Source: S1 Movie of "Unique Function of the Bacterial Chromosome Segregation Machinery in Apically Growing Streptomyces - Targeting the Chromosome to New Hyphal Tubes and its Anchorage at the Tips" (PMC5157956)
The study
The authors label the replication origin region (oriC) of the chromosome in the filamentous bacterium Streptomyces coelicolor and use time-lapse microscopy to ask how chromosomes are distributed while hyphae grow. Hyphae extend at their tips, and their cells contain several copies of a linear chromosome.

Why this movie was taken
It shows the reference strain DJ-NL102, with the segregation genes parA and parB intact. The text cites it for germ tubes growing from spores. An array of 120 tetO sites sits about 29 kb from oriC and is bound by TetR-mCherry, so a red focus marks an oriC region. Grey is most likely the DIC (transmitted light) image, as in the matching figures. Single panel. By the methods, spores were grown for about 2 h before imaging at 30 °C, with one image every 10 min; no clock or scale bar is visible in the frames supplied. The green line at the right edge is not explained.

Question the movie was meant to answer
Where are the labelled oriC regions as the cell grows, and how do their positions relate to the tip over time?

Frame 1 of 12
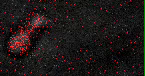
The organism is a *Streptomyces coelicolor* spore germinating into a hypha. A spore usually carries a single linear chromosome. On germination it rehydrates, resumes metabolism and replication, and pushes out a germ tube. The tube lengthens only at its tip, where DivIVA-based complexes direct new wall synthesis, and chromosomes multiply in a shared cytoplasm with few septa. DNA must therefore be carried or spread into a compartment whose growing end keeps moving away. ParB binds parS sites clustered around oriC, and the ATPase ParA, which in other work associates with tip proteins, can act on these complexes. Both are intact here, so TetR-mCherry on the tetO array tests where oriC regions normally sit as the tip advances.

Germination appears to be under way: a rounded body, probably the spore, narrows into a short extension with a paler end, most likely a young germ tube, although a second attached spore is not excluded by one frame. mCherry signal is concentrated in both parts, strongest in the spore body, but it is scattered. Single-pixel noise, also present outside the cell, prevents me from resolving or counting oriC foci. Diffuse unbound TetR-mCherry or spore autofluorescence could contribute. Whether an origin has already entered the extension remains open.

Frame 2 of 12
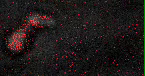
The germ tube is growing outward from its free end, which favours a germinating spore over the attached second spore I left open in the first note. The distal part has become longer and narrower and now bends away from the spore axis, while the spore body stays much the same size apart from a small shift. This fits polarised wall insertion at the tip, probably organised by DivIVA, with turgor stretching the new wall. The bend suggests that the growth zone has reoriented, though pushing against the surrounding medium could also turn the tube.

TetR-mCherry signal remains in the spore and also gathers in the tube around the bend, with less at the pale leading end. An oriC region may therefore already lie in the tube, a short way behind the tip, with others left in the spore. The signal is still too grainy to resolve foci, so neither replication nor ParA-dependent movement of an origin can be inferred yet.

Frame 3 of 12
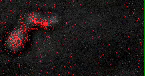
An oriC region now appears to sit in the young germ tube, close behind its growing end. TetR-mCherry, grainy around the bend before, has gathered into a compact patch several pixels wide, larger than the scattered single-pixel noise. A trail joins it to the bend, which still carries signal, and the pale apex just ahead carries little. The brightest tube signal has passed from the bend to nearly one spore width beyond it, while the tip advanced only slightly, by about a quarter of a spore width. However, weaker signal already lay about that far along the tube, so the patch need not have travelled the whole way.

This could be an origin moved toward the tip, probably by ParA acting on the ParB–parS complex near oriC. However, one step cannot separate that from DNA spreading into new cytoplasm, or from an origin already there coming into focus. The spore keeps a broad, diffuse signal, consistent with origins remaining behind, though unbound TetR-mCherry or autofluorescence would look similar. If the patch marks one origin and the spore holds another, the chromosome has already replicated, but the foci cannot yet be counted.

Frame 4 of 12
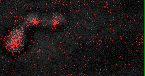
The labelled DNA in the germ tube now looks like two separate oriC regions, one moving with the tip and one staying behind. The TetR-mCherry trail that joined the bend to the forward patch has broken up. One cluster remains at the bend, while the other lies farther along, again just behind the advancing pale apex. The tip has extended by about half a spore width. If the leading cluster is the earlier patch, it has moved nearly twice as far, shortening its distance to the tip by about a third.

New wall is added only at the apex, so older wall would not carry DNA forward. The stationary rear cluster also argues against a uniform shift of the tube's contents. Active positioning, probably by ParA linking the ParB–oriC complex to the tip, fits better, but cytoplasmic flow or nucleoid expansion remains possible. The clusters may be replicated sister origins, though no duplication was resolved and the leading one is weaker and grainier than before, which makes its position less certain. The spore keeps its diffuse signal.

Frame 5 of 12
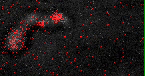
The germ tube now holds two distinct oriC regions or clusters, one of them still close behind the tip. The leading TetR-mCherry focus has become much larger and more compact, clearly above the noise, which strengthens the earlier two-cluster reading. The apex has extended by somewhat less than half a spore width while this focus hardly moved, so its gap to the tip has widened and the ground it gained before is largely lost, although its earlier position was grainy. That fits a loose association with the tip zone better than rigid attachment, perhaps through ParA acting on ParB–oriC complexes.

The rear focus has left the bend and moved up the tube, farther than the leader did, narrowing the distance between them. It is therefore not fixed at the bend, which weakens my earlier use of its stillness against bulk movement of the contents. The leader's brightening could mean newly replicated origins held together, but better focus would look the same. The spore's diffuse signal is sparser, possibly from bleaching, focus or dilution of unbound reporter, so it does not show that origins left.

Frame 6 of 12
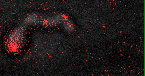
At least one oriC region has probably stayed in the spore while others travel with the germ tube. A compact TetR-mCherry focus now stands out at the end of the spore farthest from the tube, where the signal had been diffuse. With the two clusters in the tube, this suggests at least three origin regions, so replication has probably taken place, although no duplication was resolved. The leading focus dimmed as the spore focus appeared, so a shift in focal plane could explain both intensity changes; it also weakens my idea that the leader's earlier brightening meant new origins.

The tip has extended and turned into a second bend, showing that its growth zone reoriented. The leading focus advanced by about as much as the tip, so its gap roughly held, while the rear focus moved about half as far. Weak, grainy signal between leader and apex could be a separating sister origin or noise. Overall, the leader tracks the tip loosely, consistent with ParA–ParB positioning but not proof of it.

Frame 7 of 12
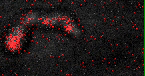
The leading oriC region has probably followed the tip around the second bend. As the apex extended, the brightest TetR-mCherry patch in the front of the tube went from the bend to a position beyond it, closer behind the pale, nearly signal-free tip than before. However, this patch lies almost exactly where the weak signal between leader and apex was, and fainter signal persists at the bend. A second origin, perhaps a separating sister, may therefore have been there already and now be clearer; 10-min sampling cannot decide. Either way, labelled DNA again occupies the subapical zone, as expected if ParA and ParB hold an origin near the growing end.

The rear cluster barely moved while the tip advanced, so the tube's contents are not simply shifting forward together. The spore's signal has become broader and stronger, consistent with several origins there, from continued replication, but reporter accumulation or focus could do the same. Because spore and front patch are now bright together, the focal trade-off I suggested last time is not a consistent pattern.

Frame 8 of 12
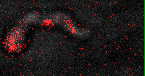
The tip has outpaced its leading oriC region over this interval. The apex extended and turned again, while the front TetR-mCherry patch advanced only about half as far, so the gap it had just closed has reopened. An origin that lags and then catches up suggests a loose, intermittent link to the tip zone, perhaps ParA repeatedly capturing ParB–oriC complexes, rather than a rigid tether. The patch is also drawn out along the tube, back toward the second bend, which could be two nearby origins, one moving origin or grainy signal.

The rear cluster has stayed in place and become compact and bright, supporting a real oriC region or group of origins that does not travel with the tip. Grainy signal around the first bend has largely gone, so probably no stable focus lay there. The spore's signal is only about a tenth weaker than in the previous frame and remains above its level in the early frames, densest at the end away from the tube. At least one origin probably remains there, and several are possible, but focus or reporter accumulation could also account for this level.

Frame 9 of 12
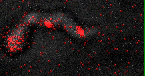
The leading oriC region has roughly kept pace with the tip this time. The apex extended by about the same modest step as before and is turning again, while the front TetR-mCherry signal moved forward into the new bend. Its gap to the pale, nearly signal-free apex has held or widened slightly, depending on where in the earlier drawn-out signal the origin lay. The focus has not caught up.

The drawn-out signal has become one compact, bright focus and the second bend has largely cleared. This favours one origin, or a tight group, moving forward over a second origin left behind there, though sharper focus could contribute.

The rear cluster has hardly moved, so the two foci are farther apart because the leader advanced through tube that was already built, not because the tube between them stretched or its contents shifted together. Selective positioning of the leading origin, probably by ParA acting on ParB–oriC near the tip, fits well but is not tested here. The spore keeps a broad signal in which origins cannot be counted.

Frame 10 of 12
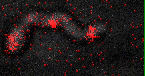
The leading oriC region has caught up with the tip, and the rear one has moved forward too. As the apex extended and turned up out of the last bend, the front TetR-mCherry focus advanced about half as far again as the tip, so the gap to the nearly signal-free apex has narrowed. This supports repeated recapture near the growing end, probably by ParA acting on ParB–oriC, over steady drift.

The rear focus moved a little under half as far as the leader while the older bends and spore stayed put, so I was wrong to treat it as an origin that does not travel with the tip. Some forward flow of cytoplasm or spreading DNA could carry both, but the widening distance between them suggests that the leader has an additional pull.

The leader is now broader and ragged, possibly replicated origins starting to separate, though grain or focus could explain it. The spore retains signal, so at least one origin probably remains there.

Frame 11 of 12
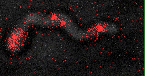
The rear oriC cluster now shows as two foci, which may be two origin regions lying about one spore width apart in the germ tube. Where one compact TetR-mCherry focus sat, there are now two, one near the old position and one farther toward the tip, joined by faint signal. Sister origins moving apart, probably helped by ParB–oriC complexes and ParA, would look like this. However, weak signal already lay ahead of the rear focus in the previous frame, so a second origin could simply have come into focus, and the two foci together are no brighter than the earlier cluster. The split could also be grain in a patchy signal, and one frame cannot show when replication happened.

The apex extended again, now straighter, and the leading focus followed by slightly less, so its gap to the nearly signal-free tip held or widened a little. This still fits loose tip association. The leader is compact again but trails grainy signal backward, so its earlier raggedness has not become a clear split. The spore's signal is broad and strong, with origins still uncountable, consistent with DNA remaining there.

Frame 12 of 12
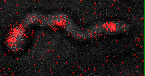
The leading oriC region has again kept pace with the growing tip. As the apex extended nearly straight ahead, the front TetR-mCherry focus advanced by almost the same distance, so its gap to the tip roughly held. The older bends stayed put and the rear signal did not advance with it, so general forward flow is a poor explanation. Recapture or tethering near the tip, probably through ParA acting on ParB–oriC, fits better, though without a mutant here this remains inference.

The rear pair has not stayed apart: one main focus now lies between the two previous positions, somewhat nearer the forward one, amid scattered signal. A lasting separation of origins there is therefore not supported; origins may have moved back together, but focus or noise could have produced the split. The leader is elongated, possibly two close origins, and the spore still retains signal. Across the movie, one origin or tight group follows the tip at a fairly short distance while others remain behind.

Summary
A *Streptomyces coelicolor* germ tube inserts new wall at its tip, so older wall stays in place and chromosomes must be carried or spread toward the moving end. ParB binds parS sites near oriC, and in other work the tip protein Scy recruits ParA to hyphal tips (PMC3718342). Assuming consecutive 10-min images, the movie covers about 110 min. At 0 min, a spore bears a short tube with unresolved TetR-mCherry signal. By 30 min (frame 4), one oriC cluster lies near the tip and another at the first bend. The tube then curves one way, turns back (60–80 min) and straightens, lengthening about 1.7 times as fast after frame 7 as before it. The leading cluster follows through both turns, while the rear one creeps forward more slowly and their spacing more than doubles. The spore retains signal throughout. The leader's gap to the tip fluctuates, averaging about one spore width in frames 4–7 and about 1.4 in frames 9–12.

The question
Partly answered. From frame 4 onward, one oriC region, or a tight group, accompanies the growing tip while another lies farther back in the tube. Signal in the spore suggests that more remain there. Frames 4, 7, 9 and 12 show the leader behind an apex with little signal. Its gap lies between about 0.8 and 1.6 spore widths while the tip advances about six, so it follows loosely: it lags (frames 5 and 8) and catches up (frame 10). The rear cluster moves less than half as far, which argues against uniform forward flow. Noise and 10-min sampling prevent reliable counting or timing of replication; the rear pair seen in frame 11 did not persist. Without a mutant, this movie cannot show that ParA and ParB cause the following. In the same study's ΔparA film (S3), the bright oriC focus lies several hyphal widths behind the visible tip, which agrees with a role for ParA, but it is one older hypha of another strain with a faint tip.

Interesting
1. The leader's gap is wider in the later, faster-growing tube, increasing most clearly between frames 7 and 9, then partly closing. Origin transport may lag behind fast growth, or the tip zone may lengthen as the tube matures. Moderately sure, because the apex is faint and the gap varies from frame to frame. Plot gap against elongation rate in many hyphae, with a tip marker such as DivIVA-GFP, with and without parA.

2. The rear cluster moves forward through tube that is already built (frames 4, 7 and 12). This could reflect nucleoid expansion, weak flow or ParA-driven spacing. Fairly sure of the net movement, unsure of the cause and whether it is the same origin throughout. Image faster with a DNA stain and inert cytoplasmic particles, in wild type and parA mutants.

3. Broad signal persists in the spore and is stronger from frame 6 onward than before. It could mean retained, replicating chromosomes, or unbound reporter, autofluorescence or focus. In *S. venezuelae*, replication is reported to begin in the spore before the tube emerges, and a similar reporter gives smaller or diffuse signal without tetO (PMC13121528). Unsure. Compare with spores lacking the tetO array or TetR-mCherry, and add a labelled replisome with z-stacks.

